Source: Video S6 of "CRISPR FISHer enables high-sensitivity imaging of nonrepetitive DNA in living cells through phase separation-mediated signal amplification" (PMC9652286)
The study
The authors develop a CRISPR labelling system, in which nuclease-dead Cas9 and an engineered guide RNA gather fluorescent proteins at a chosen DNA sequence, and use it to follow chromosomal loci, small extrachromosomal circular DNAs (eccDNAs) and viral DNA in live human cells.

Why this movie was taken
It belongs to a set of recordings comparing eccDNAs with chromosomal sites, and is the chromosomal one. The frame label reads Chr13Rep, a repetitive region (about 350 repeats) at 13q34 on chromosome 13. The cells are probably HepG2, but this is not stated for this movie. Red marks the labelled locus, with diffuse unbound label; the exact red protein is not stated. Left: a 3D rendering of a confocal z-stack in a gridded box. Right: a 3D plot of spot trajectories (X, Y, Z position in µm), with colour bars for distance from origin and for time. Scale bar 3 µm (right panel). Tracking covers about 5 min; the frame interval is not given and there is no clock.

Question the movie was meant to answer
How, and how far, do the labelled chromosome 13 loci move over a few minutes?

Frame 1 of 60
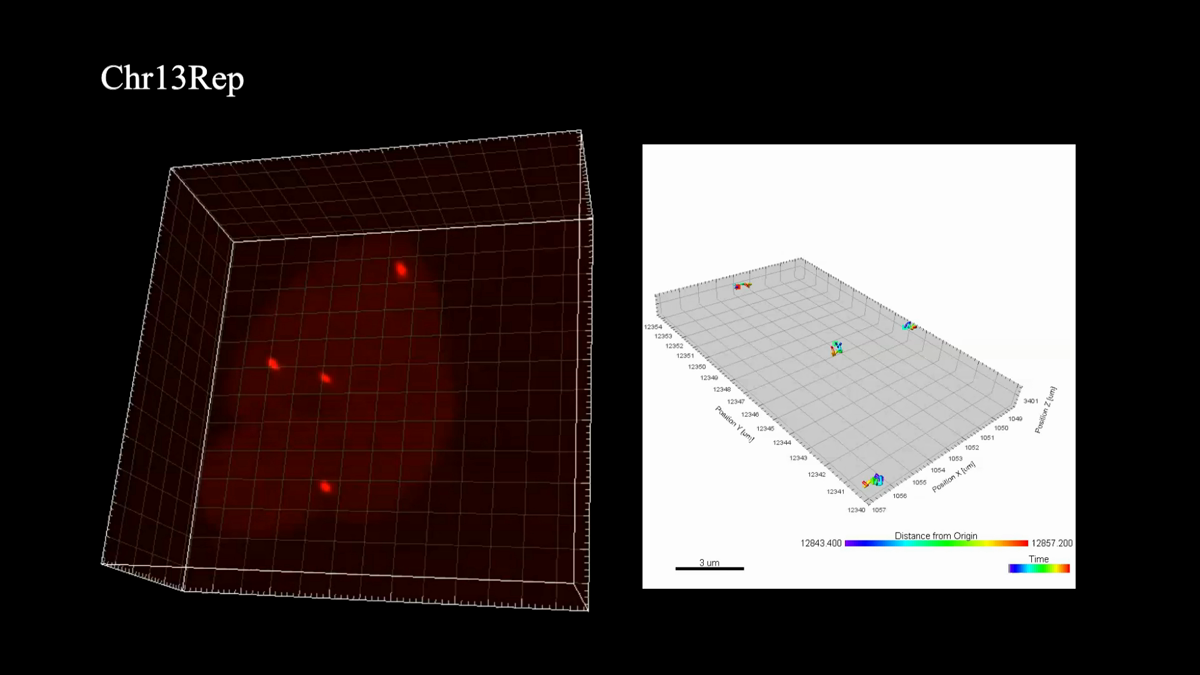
The system is human chromatin in a living interphase nucleus. Each chromosome 13 is a very long polymer folded into its own territory, and its 13q34 end carries about 350 copies of a repeat. Dead Cas9 and its guide RNA bind these repeats without cutting them, gathering enough fluorescent protein to stand out from unbound complexes. Thermal forces and ATP-dependent activity jostle such a locus, while its connection to the rest of the chromosome, crowding and attachments to nuclear structures normally hold it back. The experiment asks how far this tethered DNA wanders in minutes, as a reference for eccDNAs, which lack that chromosomal connection.

Unbound label fills a smooth-edged nucleus with a lobe at one end, consistent with interphase, and four compact foci stand above it. Their wide separation suggests four chromosome 13 copies rather than sister chromatids, which would usually lie close together as doublets; the cell is probably aneuploid or tetraploid. One frame cannot show movement, but the plot already displays the tracks: four tight tangles, each about a micrometre or less across and separated by several micrometres, pointing to local confinement. Each track line runs through the full colour range, so its colours encode time, whereas the square on each track appears to carry distance from a remote stage origin and does not give displacement.

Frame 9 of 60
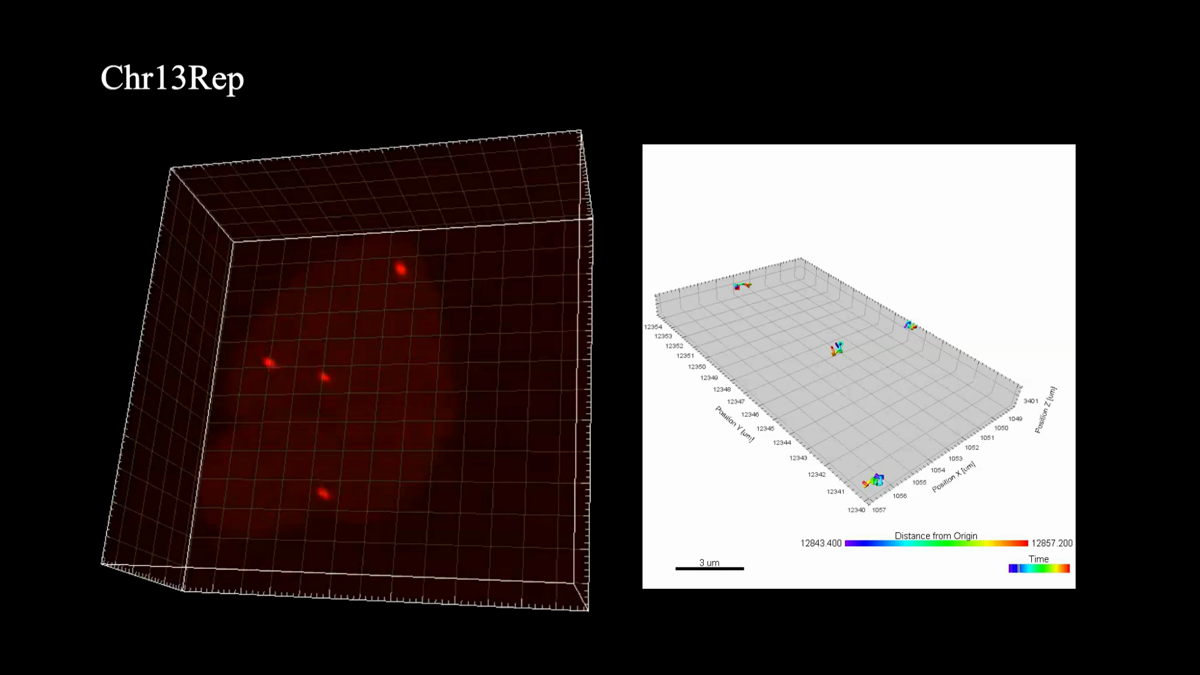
Each chromosome 13 locus is jostling on its own, as expected for a segment held within a long chromatin polymer. The locus nearest the lobe barely moves at first, then makes a small step away from the central pair late in the interval. The locus near the lateral nuclear edge creeps slightly outward, while the other two stay almost in place. Judged against the plot's spacing, these shifts are roughly a few tenths of a micrometre, over perhaps 40 s if the frames sample the 5 min evenly.

Because the nuclear outline holds still and the loci do not shift together, whole-nucleus drift or rotation is unlikely to explain this. Thermal and ATP-dependent fluctuations of the local chromatin are the probable cause; a few steps cannot separate them or show directed transport. All four loci remain compact and far apart, consistent with confinement, but confinement will only be tested if the displaced loci return or stop spreading.

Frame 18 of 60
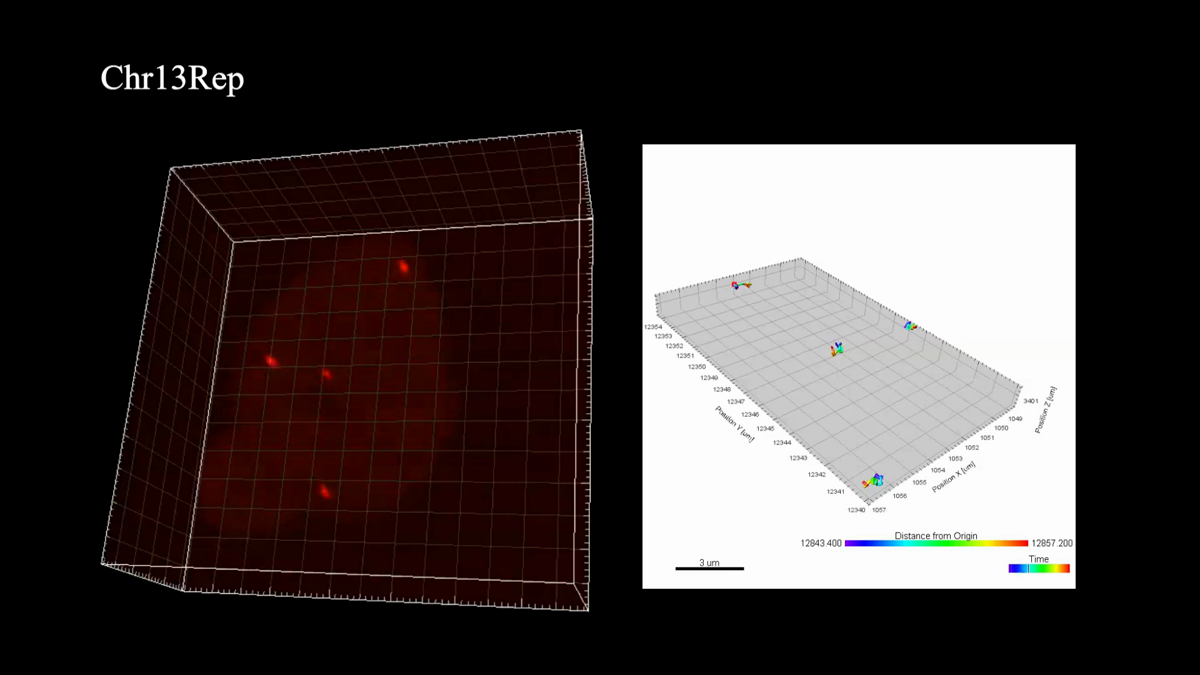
The lobe-side chromosome 13 locus now reverses, which fits a tethered segment but does not yet prove confinement, because a free random walk also steps back. It returns toward the central pair early in the interval, undoing part of its earlier outward move, then slips outward again. The locus near the lateral edge likewise shifts inward. The central locus holds still, then steps toward the far pole, and the polar locus moves only at the end. Each step is roughly 0.1–0.3 µm, over about 45 s if sampling is even.

Such small, reversible and unsynchronised steps are expected of a polymer segment pulled back by its neighbouring chromatin, probably driven by thermal and ATP-dependent forces. However, all four loci end displaced by about 0.15–0.25 µm in the same general direction, with their mutual distances restored to within roughly 0.1 µm, and the nuclear outline edges the same way. In this interval a small drift, of the nucleus or the stage, therefore probably adds to the local jostling, although the staggered timing argues against it being the only cause.

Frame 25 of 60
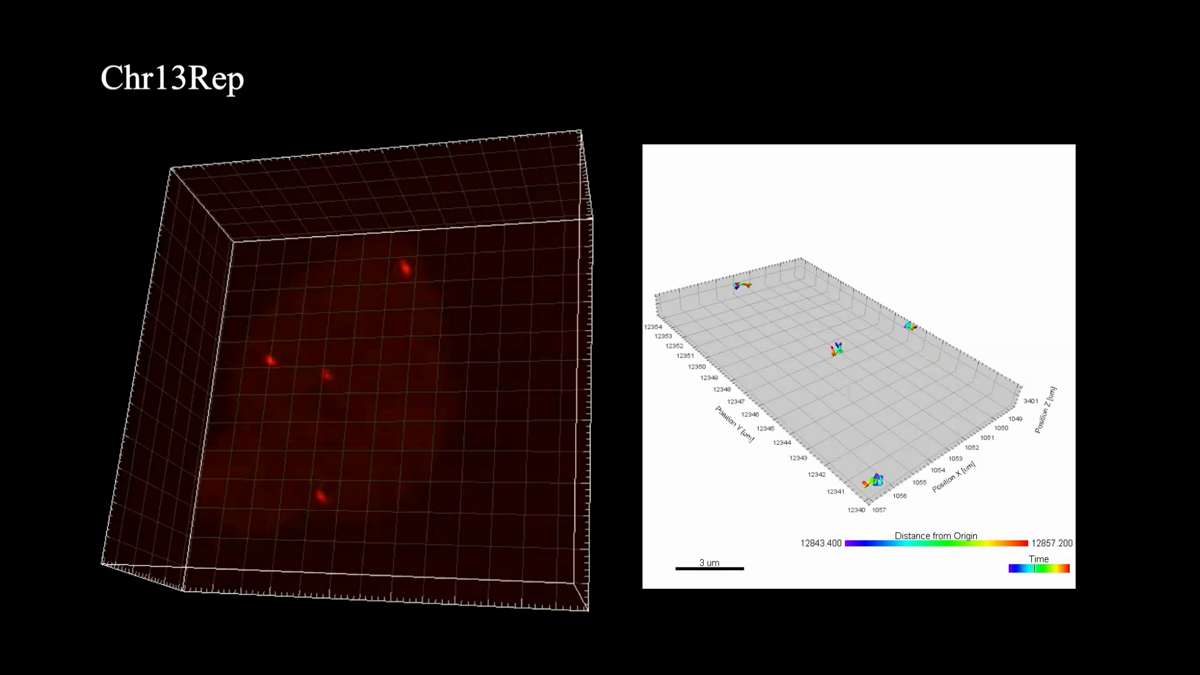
The lobe-side chromosome 13 locus resumes its outward excursion, so its earlier return did not bring it back to a fixed resting point. It moves away from the other three in at least two small steps of the same sense, about 0.35 µm in all over roughly 35 s if sampling is even. Meanwhile the central locus ends almost where it began, and the lateral and polar loci shift by only about 0.1–0.15 µm, close to the measurement limit.

Shared drift cannot explain this, because the lobe-side locus ends 0.2–0.3 µm farther from each of the others. A slight turn of the nucleus may contribute: the lobe-side and polar loci also move sideways in opposite directions, and the best common rotation of the four loci is about 1°. Rotation would not lengthen the distances, however, so local chromatin motion best explains the outward part; perhaps this segment lies in a looser or more active neighbourhood. Two steps in the same sense can arise by chance and do not show directed transport, and the excursion is still tiny beside the nucleus.

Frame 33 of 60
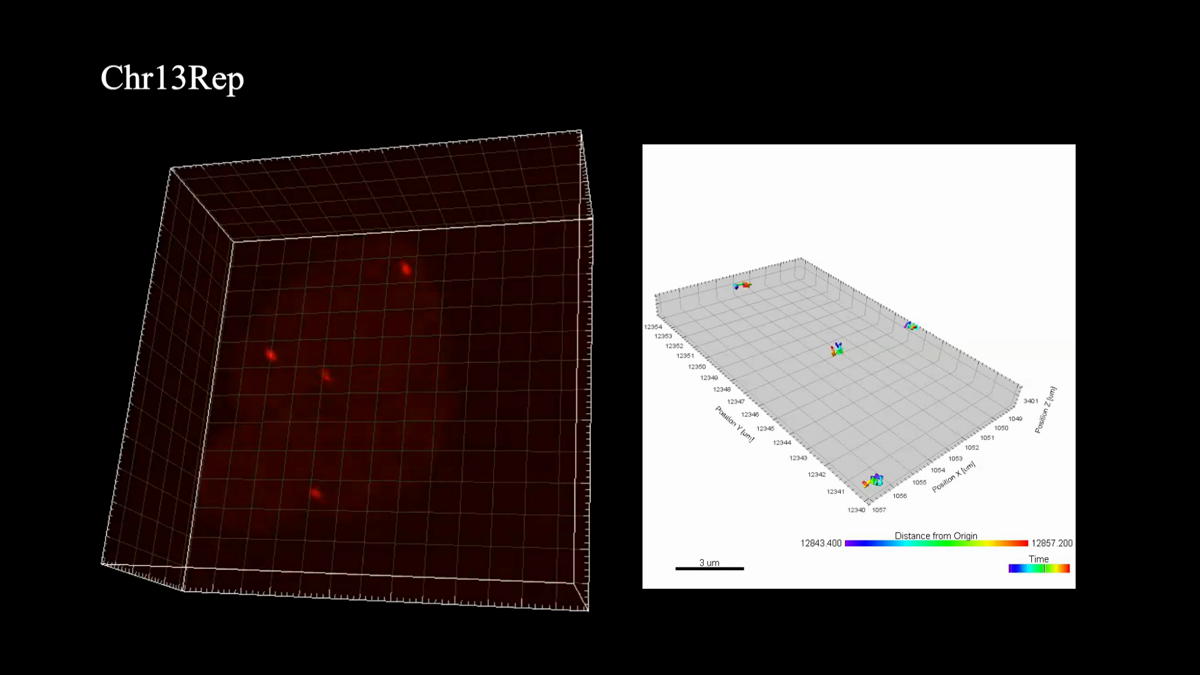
The lobe-side chromosome 13 locus now turns sideways and partly back, so its outward run was not steady transport, as expected for a tethered segment. Early in the interval it moves about 0.3 µm toward the nucleus's lateral side and slightly toward the central pair. It then creeps a little farther sideways and slightly outward again. The lateral locus steps inward and toward the far pole, slips back outward, then steps poleward again, ending about 0.35 µm along the nuclear edge after perhaps 40 s. The central and polar loci hardly move.

Because two loci move while the other two stay nearly fixed, a shared straight drift is unlikely. A turn is harder to exclude: the lateral locus goes poleward while the lobe-side locus goes sideways, both in the same sense around the nuclear centre, and the distance between them is unchanged. The four loci together fit a rotation of nearly 2°, with local chromatin fluctuations on top. Mobility may differ between copies at any moment because their surroundings differ, but part of that difference may come from where each copy lies in a slowly turning nucleus.

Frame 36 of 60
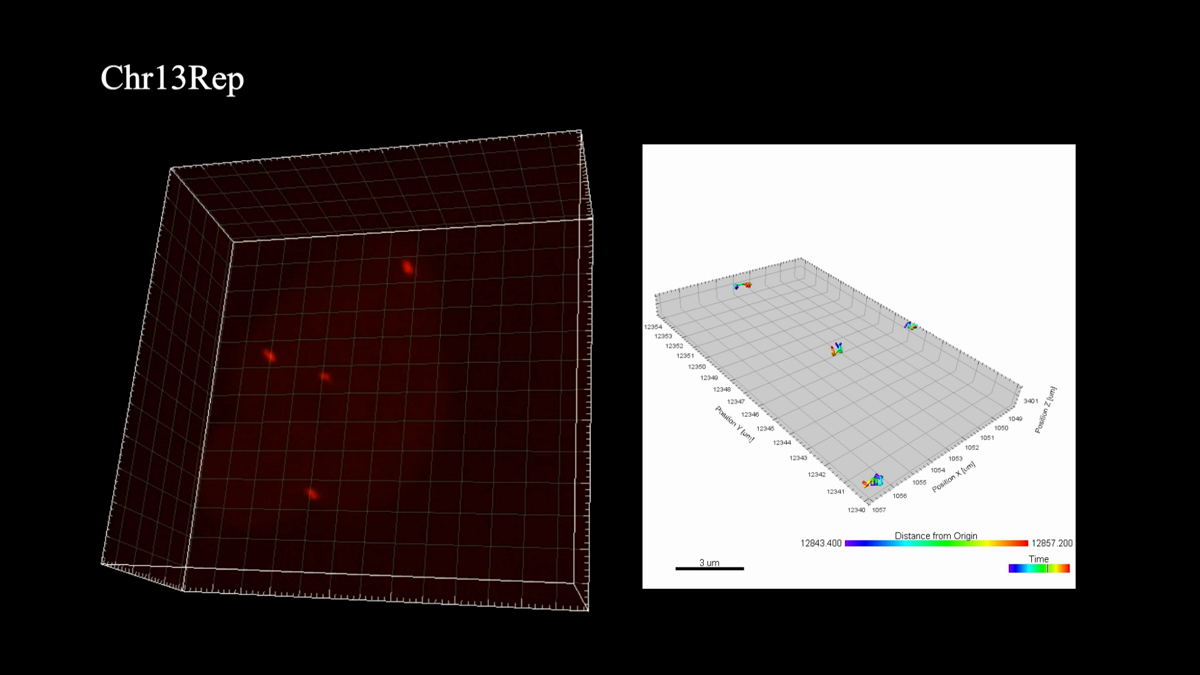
The lobe-side chromosome 13 locus keeps slipping sideways toward the nucleus's lateral edge, by about 0.2 µm over perhaps 15 s, while its distance along the nuclear axis hardly changes. It is now repeating the sense of its previous sideways step instead of recoiling. The other three copies shift by only about 0.1 µm, near the measurement limit, and in differing directions. The polar locus moves the opposite way sideways, so a further slight turn of the nucleus, about 0.5° by the four loci, probably carries part of the slip.

A tethered segment need not return to one fixed point: its chromatin surroundings probably rearrange too, so the small zone it explores can creep slowly while its jostling stays restricted. Its own track in the plot, the one at the end nearer the central pair, has its late-coloured positions to one side of the early ones, which fits such a creep, although slow rotation or chance steps could give the same pattern. All four foci remain compact and widely separated, so the chromosome copies still behave as locally confined chromatin.

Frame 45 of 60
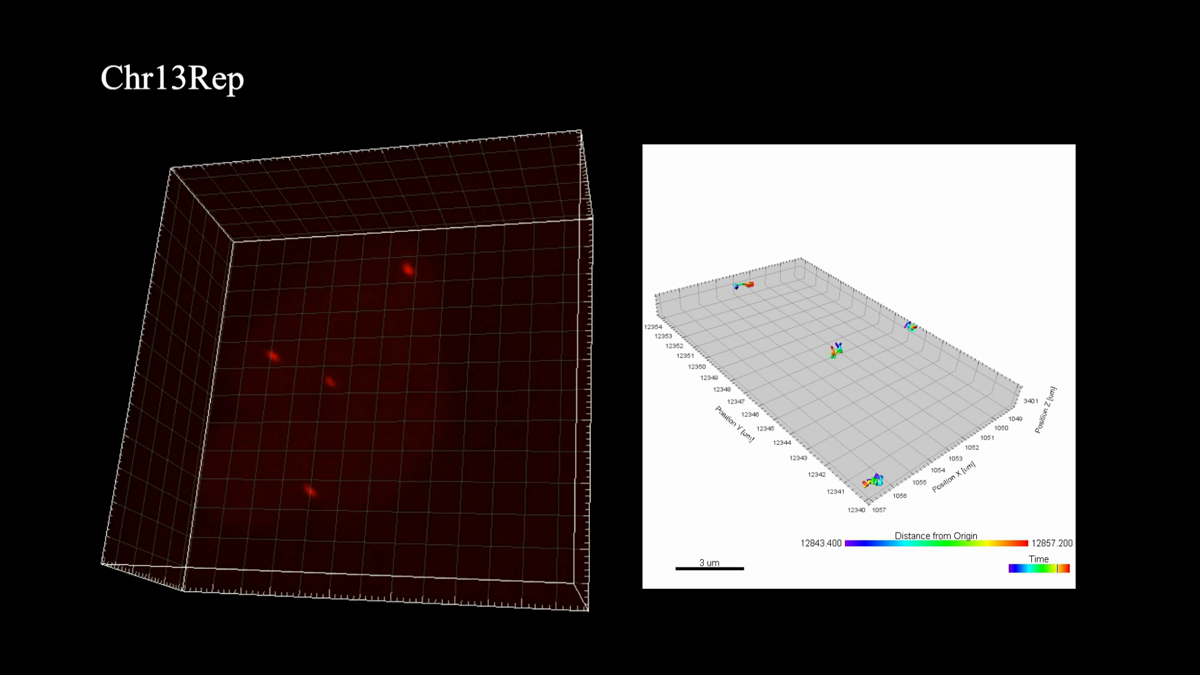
The central chromosome 13 locus, nearly still during several earlier intervals, now becomes the most mobile copy. It creeps inward from the lateral edge and along the nuclear axis toward the lobe in three small steps of the same general sense, by roughly 0.4–0.45 µm. The lateral locus shifts inward by about 0.2 µm. The lobe-side locus moves about 0.2 µm, still sideways and slightly back toward the central pair, and the polar locus only about 0.15 µm. The time marker advances in step with the frames, which supports about 45 s for this interval.

The switch in which copy moves most suggests that the lobe-side locus's earlier mobility was at least partly a passing state or chance, not a fixed property of that copy. The central and lateral loci share an inward component, so the chromatin around them may be moving together, as coherent motions over micrometres have been seen in other nuclei [PMC9754109]. Uniform drift fits poorly, because the lobe-side locus moves the opposite way sideways. The four loci together fit less than 1° of further turning, too little to carry the central locus this far. The central copy has not yet recoiled, but its displacement remains far smaller than the gaps between loci, so its motion still looks local.

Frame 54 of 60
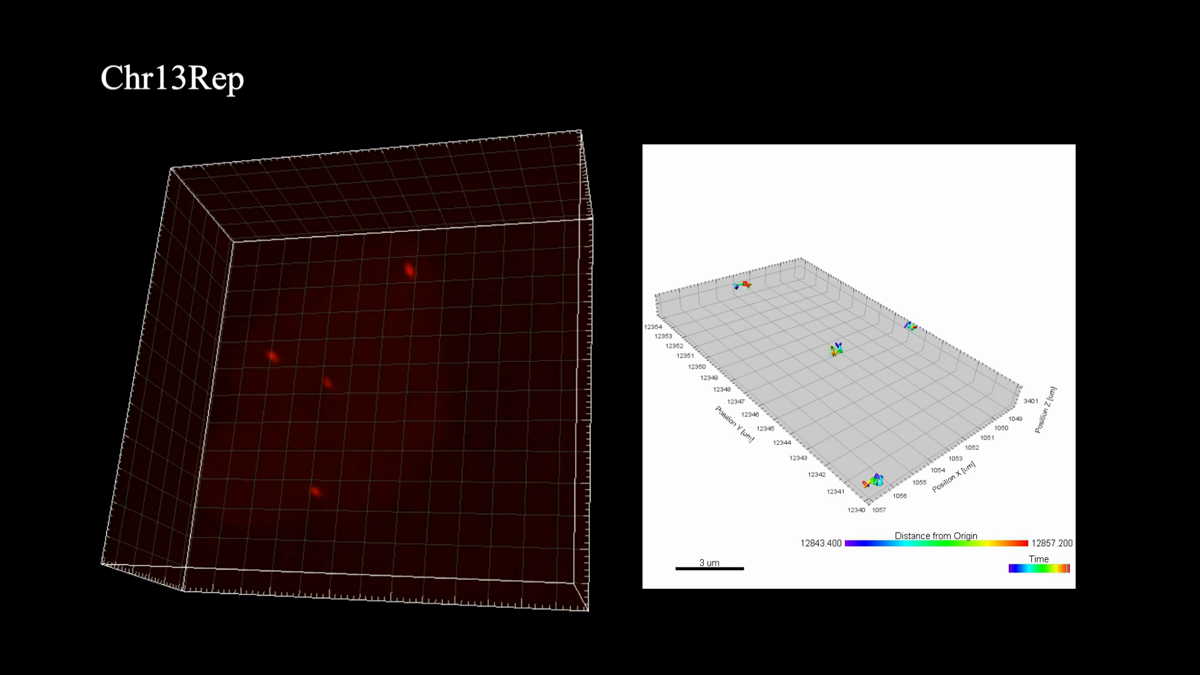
The central chromosome 13 locus now gives back part of its recent inward creep, the recoil the previous interval lacked. It stays almost still at first, then late on steps about 0.2 µm, back toward the lateral edge but also slightly farther along the axis toward the lobe. The recoil is therefore only sideways and partial, which a tether or a chance step could give. The lobe-side locus has meanwhile become the most mobile copy again. It moves inward from the lateral edge in small successive steps, by about 0.3 µm over some 45 s, undoing part of its long sideways slip. The polar locus moves out and back, ending only about 0.1 µm away, and the lateral locus only jitters.

The central and lateral loci share no motion this time, so the coherent chromatin movement I suggested earlier was at most brief, and chance may explain it. Mobility has returned to the lobe-side copy, so its segment may be held more loosely, but its place far from the nuclear centre also makes it sensitive to any turning of the nucleus. After most of the recording, all four foci remain compact and far apart, so the data still favour local confinement, although slow creep of the confining zone remains possible.

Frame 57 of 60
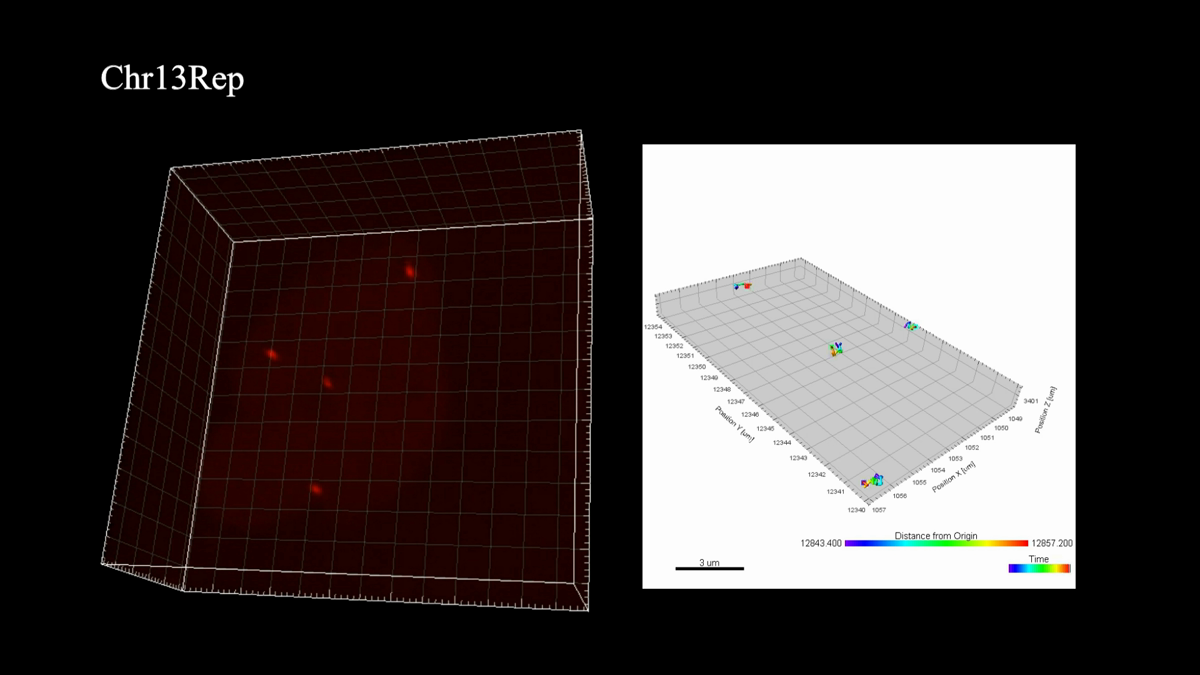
The chromosome 13 loci are almost quiet over this short interval, roughly 15 s if sampling is even, as expected for chromatin segments jostling within a restricted zone. The central copy stays where its last step left it. The lobe-side copy, which had been creeping inward from the lateral edge, stops that creep and slips only about 0.1 µm along the nuclear axis toward the central pair. The polar and lateral loci also shift by roughly 0.1 µm, near the measurement limit.

The lobe-side and polar loci edge toward each other while the central one holds still, so uniform drift does not explain the shifts, though localisation error could. The pause shows that the previous run of same-sense steps did not continue as sustained transport; a passing local fluctuation or chance is the likelier cause. Near the end of the recording, no copy has moved far compared with the micrometres separating them.

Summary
In this interphase nucleus, dead Cas9 and its guide RNA gather fluorescent proteins on the 13q34 repeats, marking four chromosome 13 loci. Each locus is part of a long chromatin polymer, so thermal and ATP-dependent forces can jostle it while its chromosome and surroundings normally hold it back. Times assume even sampling of 5 min, with a new volume about every 15 s. During the first 1.5 min the loci made small, staggered steps, with a slight shared shift, and the lobe-side locus moved out and partly back. It then moved out again, turned toward the lateral edge by about 2.7 min and kept slipping that way until about 3.7 min. Meanwhile the lines joining the loci turned slowly, and late in this period the central locus made its own excursion. By about 4.7 min both had partly recoiled. All four foci stayed compact and micrometres apart. Foci and unbound label faded together, which suggests photobleaching rather than loss of dead Cas9 from the repeats.

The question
The loci jostle irregularly and often step back. In projection their net displacements are roughly 0.3–0.6 µm, and the largest excursion, by the lobe-side locus, is about 0.9–1.0 µm, against separations of roughly 3–15 µm. Frames 1, 33, 45 and 57 show this best, and the tight tracks in the plot agree. The movie clearly shows that these loci stay local over about 5 min. It answers how they move only partly. Uncorrected squared displacement grows almost in proportion to time, without a plateau, because slow nuclear turning adds to local motion. Once the common turn is subtracted the spread is smaller and levels near 0.1 µm² beyond about 2.5 min, but four loci and 20 time points are too few to prove confinement. Other work on a CRISPR-labelled human locus used distances between spots to avoid such drift and found confined diffusion [PMC5424063]. The frame interval is unstated, distances borrow the plot's scale with an error of about 10–15%, and this movie alone gives no eccDNA comparison.

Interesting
First, the lines joining the four loci all turn in the same sense between frames 1 and 57, by about 4.5° as a group, mostly between about 1.5 and 3.7 min. The nuclear outline turns the same way by about 3°, although its fading edge makes this less certain. The nucleus is therefore probably rotating slowly. Separations still change, by up to about 0.5 µm between first and last frames and 0.9–1.0 µm along the way, so local motion remains. Confidence is moderate to high. Tracking lamin or many chromatin landmarks, then subtracting rotation, would test it.

Second, the lobe-side locus covers the most ground, but much of this may come from its position far from the turning centre. After removing the common turn, it is still the farthest displaced at mid-recording, yet over several minutes it spreads about as much as the central locus, while the lateral locus near the nuclear edge spreads least. The edge copy may be better anchored. Confidence is low with one nucleus. Longer tracking with lamina labelling, and transcription inhibition or ATP depletion, could separate anchoring from activity.

Third, four separated foci suggest four chromosome 13 copies, and no doublets are resolved. The cell may be aneuploid or tetraploid; closely paired sister loci could still be hidden. Confidence is moderate. Chromosome 13 painting, a second 13q probe and a cell-cycle reporter would test copy number and replication state.

